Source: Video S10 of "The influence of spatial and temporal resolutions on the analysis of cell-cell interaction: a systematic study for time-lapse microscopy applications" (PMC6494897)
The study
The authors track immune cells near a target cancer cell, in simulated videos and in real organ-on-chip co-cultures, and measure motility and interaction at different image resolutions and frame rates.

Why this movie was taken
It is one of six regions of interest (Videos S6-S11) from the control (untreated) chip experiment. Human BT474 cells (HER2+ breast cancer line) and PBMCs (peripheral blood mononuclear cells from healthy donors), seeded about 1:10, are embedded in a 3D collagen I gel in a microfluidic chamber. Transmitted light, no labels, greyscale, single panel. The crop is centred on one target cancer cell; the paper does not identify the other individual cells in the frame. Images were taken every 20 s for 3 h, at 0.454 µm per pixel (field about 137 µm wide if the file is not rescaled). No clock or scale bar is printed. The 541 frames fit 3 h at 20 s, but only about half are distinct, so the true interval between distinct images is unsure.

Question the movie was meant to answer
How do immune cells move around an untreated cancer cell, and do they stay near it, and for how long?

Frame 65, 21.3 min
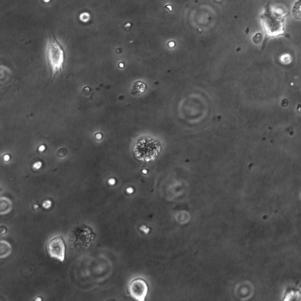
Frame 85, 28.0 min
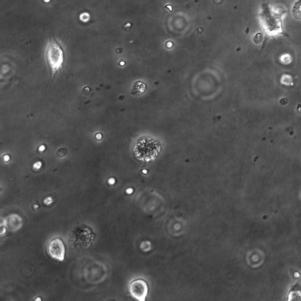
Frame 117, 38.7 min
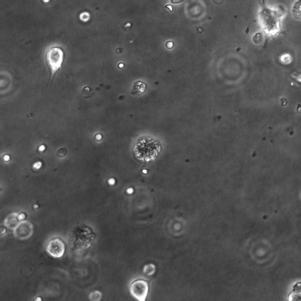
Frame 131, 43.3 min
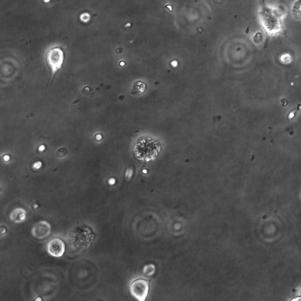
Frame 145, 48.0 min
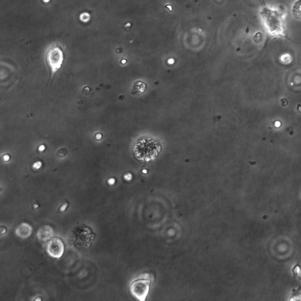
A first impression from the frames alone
One leukocyte appears to reuse the same resting spots within a small territory. Read across the contact sheets, what looks like one leukocyte rests at one spot from about 20 to 39 min. It then parks about 7-8 µm nearer the target from about 43 to 57 min and moves away. By 72 min it is back at what looks like the first spot, to within my reading error (about 1 µm), and holds there to about 128 min. It then runs farther off, and by 180 min it is about 2 µm from the second spot. The notes treat these as separate dashes and pauses. Together they suggest a confined walk with remembered stopping sites over more than 2.5 h. Unstimulated T cells in collagen are known to stop and go, but returning to the same place needs a cause. A collagen pocket or self-made channel, a trace of adhesion left behind, or an unseen partner at another depth could each do it. If common, such confinement would raise 'time near the target' for cells that happen to live beside it, without any attraction. It is one cell, with identity inferred across frames.

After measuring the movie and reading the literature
One immune cell returned once to its spot
A small immune cell left its resting spot in a collagen gel, moved about one cell width away, came back by a similar route and settled within about 0.1-0.2 micrometre of where it had been, but this happened once in one cell, and luck or a hole in the gel could explain it.

The limits come first. The exact return is one event, at one of seven rest sites, in one cell. Its cause cannot be tested in this movie, and a search of four control fields shows no excess of returns: at most one unviewed automated hit, two with this cell, against 1.1 expected.

What is seen is still clear. A small bright blood leukocyte in the upper field of Video S10 was followed from 10 to 180 min as a single cell, in a field stable to about 0.2 px. It rests at site A until 40 min, dashes 7.5 um to site B, rests about 11 min, reverses, overshoots A by 2.3 um and pauses ten minutes (a stop the first reader missed), then slips back into A for 57 min. It then visits three new places and ends near B.

The return to A is precise: 0.19 um by centroid, about 0.06 um by registration, with the same ring pattern, so probably the same depth. A looked empty meanwhile. The first stay itself shifted by about 0.7 um. B was not reused: the cell misses it by 1.9 um, looks different optically, and simulated walks do as well 19-34% of the time. 'Remembered sites' shrinks to one site, revisited once. Nor is the cell shown to be confined: its displacement rises again at 100 min.

Walks with the same hop lengths return within 0.23 um in 0.3-0.8% of runs; on a line, 17%. Outbound and return routes lie 0.9 um apart on average and share a detour about 3.5 um off the straight line, though I ran no null for that overlap and the line model is post hoc. I favour, at about 45%, reversal along a gap in the collagen ending in a pocket. A particle caged within a few micrometres is consistent with such pores. A footprint predicts the same, and having picked this cell from about twenty makes luck a serious rival.

In five other control movies (three independent fields) I verified only a weaker case, one cell seen in both S6 and S7 that moved or stretched about 5 um and resettled. Tracker gaps make absence weak evidence.

The paper's text, supplement and Figure 6 do not discuss such returns. Path retrieval is established for epithelial cells on patterned surfaces (PMC8257581), and collagen porosity affects T cell movement (PMC8416057). What is left as new is a single leukocyte example. Reflection imaging of collagen with dense tracks of many cells would decide between pocket, footprint and luck.

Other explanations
(1) Chance return in a stop-and-go walk, about 30%. Null P(some return within 0.5 px) is 0.3-0.8%, within 1 px 0.9-3.5%, but the cell was picked after viewing, from about 20 multi-stop tracks in four fields. By inference that gives roughly a 10% chance of one such case. For it: no population excess. The B revisit at 1.9 um is ordinary (19-34%).
(2) Footprint or adhesion left by the cell, about 15%. Predicts the same retrace; this contrast would not show it.
(3) Elastic recoil or a thin tether, about 5%. Could help the last 2.3 um step from A2; but the body rested round at B, 7.5 um away, for about 11 min while A looked empty.
(4) Unseen partner at another depth, about 4%. No ring pattern at A when empty; a faint object could be missed.
(5) Identity swap, drift or repeated frames, about 1%.
'Remembered stopping sites' in the plural is not supported.

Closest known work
Nearest opened: PMC8257581 (passages): isolated MDCK cells on 1D/2D micropatterns leave long-lived footprints and retrieve their path, giving self-confinement. Same: reversal and reuse of visited ground. Differs: epithelial cells on a surface, footprint tested. Left as new: one anecdote of a blood leukocyte in 3D collagen re-entering an exact rest site.
PMC8416057 (passages): human CTL in 3D collagen; porosity and stiffness affect migration; cites 2-5 um pores and the path of least resistance. No site revisits in the passages read.
PMC5747518 (abstract only): human T cells pause spontaneously with calcium signals. Accounts for pauses, not returns.
PMC6502825 (abstract only): bacteria hop and are trapped in pores; an analogy.
PMC9110550 (abstract only): tumour cells in collagen channels.
From memory, not opened, a lead only: work on CTLs reusing channels in collagen (Sadjadi et al., about 2020); my search did not return it, so novelty may be overstated.

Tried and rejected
First track locked onto the caged particle at (122,64); redone in a check. Automated searches: 95 small tracks met the mover cut-off (shared fields counted twice). The wider pass kept 21 multi-stop tracks in four fields, with 3 returns against 1.1 expected. Of those 3, the S8 hit and the S9 hit at (185,49) are an identity swap and a tracker jump on inspection, as is S11 (58,60) outside that count; the third, S9 at (126,221), was not viewed (nominal excursion 3.2 um), nor were two further S11 hits of 4.3-4.4 um. So at most 1 automated return remains against 1.1 expected: no population excess. The main cell is not among those 3 because its track broke; adding it gives at most 2. The same test flags its return on the continuous track. The S8 candidate near (204,100) moved too little to count. No visible structure at A or B when empty. Not run: a null for route overlap; collagen imaging is impossible here.

